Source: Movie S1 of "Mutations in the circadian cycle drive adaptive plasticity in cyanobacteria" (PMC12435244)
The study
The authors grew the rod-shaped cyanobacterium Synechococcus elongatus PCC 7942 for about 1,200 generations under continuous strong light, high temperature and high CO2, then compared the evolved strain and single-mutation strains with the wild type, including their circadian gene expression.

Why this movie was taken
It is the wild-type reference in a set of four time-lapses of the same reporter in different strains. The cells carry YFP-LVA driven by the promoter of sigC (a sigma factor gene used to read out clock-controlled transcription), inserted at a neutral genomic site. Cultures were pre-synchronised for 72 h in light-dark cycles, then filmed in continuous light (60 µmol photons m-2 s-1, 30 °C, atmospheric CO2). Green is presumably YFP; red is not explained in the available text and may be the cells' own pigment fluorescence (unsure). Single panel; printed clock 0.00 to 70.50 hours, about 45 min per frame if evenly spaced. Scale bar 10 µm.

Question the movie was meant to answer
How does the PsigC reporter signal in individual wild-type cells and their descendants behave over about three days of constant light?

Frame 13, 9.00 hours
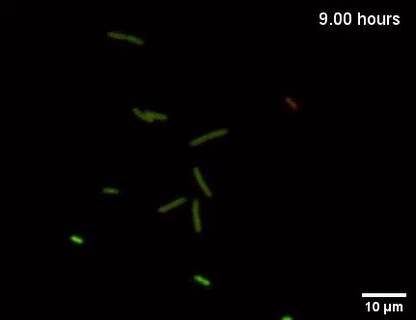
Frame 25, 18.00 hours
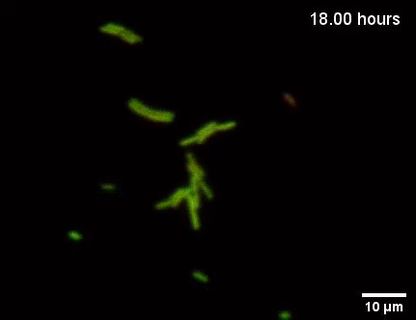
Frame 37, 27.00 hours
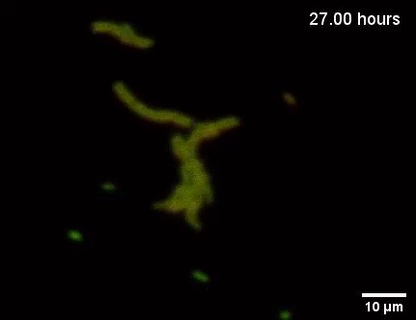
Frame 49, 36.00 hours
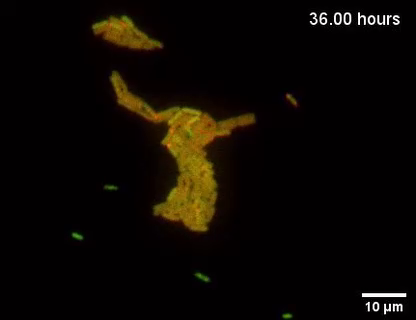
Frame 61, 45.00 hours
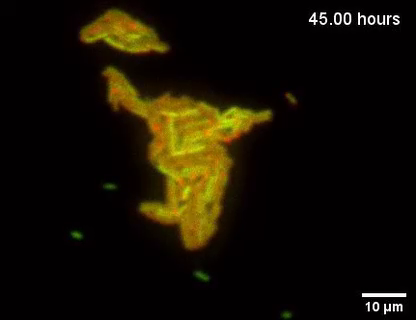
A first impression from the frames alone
A non-growing founder switches from pigment-dominated to green-dominated late in the movie. Seen: this founder loses its green signal early and is pigment-dominated from about 6 h to about 50 h. By 54 h it looks yellow-green, and at 56-62 h it is clearly green beside the tip of the arriving right arm, with no growth. The notes say the non-growing founders show no matching rise, so this change was missed. Inference: it may have lost pigment and gained nonspecific green fluorescence as it died, or reactivated the reporter after long arrest. The sharper focus at 54 h and light from the arriving arm could contribute, but the arm itself is still dim in YFP then.

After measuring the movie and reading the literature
A stalled cell slowly turns red to green
One cyanobacterial cell that never grew lost its early green glow, looked red for about a day, and then drifted slowly back toward green, probably because its pigment faded and a weak green glow showed through.

What cannot be tested comes first. There is no viability stain and no strain without YFP, so whether this cell died, and whether its green is reporter or autofluorescence, stays open.

The founder never grows (13-14 pixels) and can be followed until the colony arm touches it at about 55 h, so it is not swapped for a colony cell. Its green falls to about a third by 9 h while red stays level, so it looks red. The first reader saw a switch to green at 54 h. The pixels show a slow drift. Green climbs from about 10 h, by 68% by 29 h, while red is flat; then, between 30 and 47 h, green gains 15% and red loses 15%. Two other arrested founders also gain 12-17% green in that second window, so only the early gain is special to this cell. The ratio goes from about 0.7 to 0.9, and to 1.07 on refocus at 54 h. Later values of 1.2-1.3 are upper bounds because of arm contact.

Imaging steps exaggerate the story. At 30 h the whole colony's red jumps by almost half in one frame. At 54 h the image snaps into focus; two other founders then turn redder, so focus does not explain this cell's shift toward green.

Across the movies I counted six arrested cells that were red-dominated. The green-to-red ratio rose after its low point in six of six, and red fell within late windows free of steps in six of six, but only three of six ended greener than red. In both S4 cells, far from any colony, green rose and then declined, so their final colour reflects loss of red. Three S2 cells stayed red, and part of their rise is a one-frame step. Five arrested cells already green in S1 and S3 made no such change.

The best reading, at about 60%, is an arrested, probably dying cell whose pigment fades under a weak green signal. Slow YFP build-up in a living arrested cell is a real alternative, since green rose first without red loss. A restarted clock reporter is unlikely: there are no daily peaks.

The paper's text, where searched, does not discuss this, but Fig. 4D pictures a non-growing neighbour going from orange to green. SI Figs S8-S12 do not address it. A viability assay in Synechocystis already uses this end state. It is ordinary biology, and a caution that green in non-growing cells need not be reporter.

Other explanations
1. Focus, exposure or display steps plus codec chroma blur as the sole cause (about 15%; near certain to contribute at 54 h). For: red step at 30 h, refocus and 3-4 px shift at 54 h, red/green misregistration, S2 step. Against: smooth changes inside step-free windows in 6 of 6 cells; B and C move the opposite way at 54 h.
2. Slow non-rhythmic YFP build-up in an arrested but living cell (about 15%). For: green rises in S1 while red is flat. Cannot be separated from autofluorescence here.
3. Clock-driven reporter reactivation (about 7%). For: core green rises at 54-63 h, overlapping the start of the colony's third peak, but the arm contaminates this. Against: steady rise from about 10 h, no peaks at 12-15 or 36-40 h.
4. Replacement by a colony cell (<2%): continuous tracking.
5. Colony spill alone (<2%): green background is 0 to 53 h and the rise predates the arm. It does inflate values after 55 h.

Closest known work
Nearest: PMC3247844 (opened). In Synechocystis PCC 6803, cells that lost growth or division lose red pigment fluorescence and show unspecific green autofluorescence. Same: red-to-green end state in non-growing cells. Different: species, one excitation with a long-pass filter, no YFP, culture samples rather than one cell followed.
PMC4504671 (opened): chlorotic Microcystis are mostly dead, chlorotic Synechococcus PCC 7942 mostly recover, so red loss alone does not prove death here.
PMC5199125 (opened by keyword): source of the reporter; no match for dead or non-growing cells.
PMC11861008 (not opened; abstract): fluorescent viability assessment of cyanobacteria.
Left as new: only the time course in single followed cells of S. elongatus.

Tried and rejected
Rejected: a sudden switch at 54 h, replacement by a colony cell, spill alone. Tracking failures: automatic tracking of the founder failed once the arm touched it (frames 69 on in a check, 76 on), replaced by hand-set positions and a green-excess mask; first S4 tracks merged and were redone. A check crashed and was rerun as a check. Controls for the measure: it finds falling green in founders B and C and constant G/R in two green S3 cells. My earlier statements that the paper does not show this, and that S3 was untested, were corrected after opening Fig. 4D at scale and measuring S3.

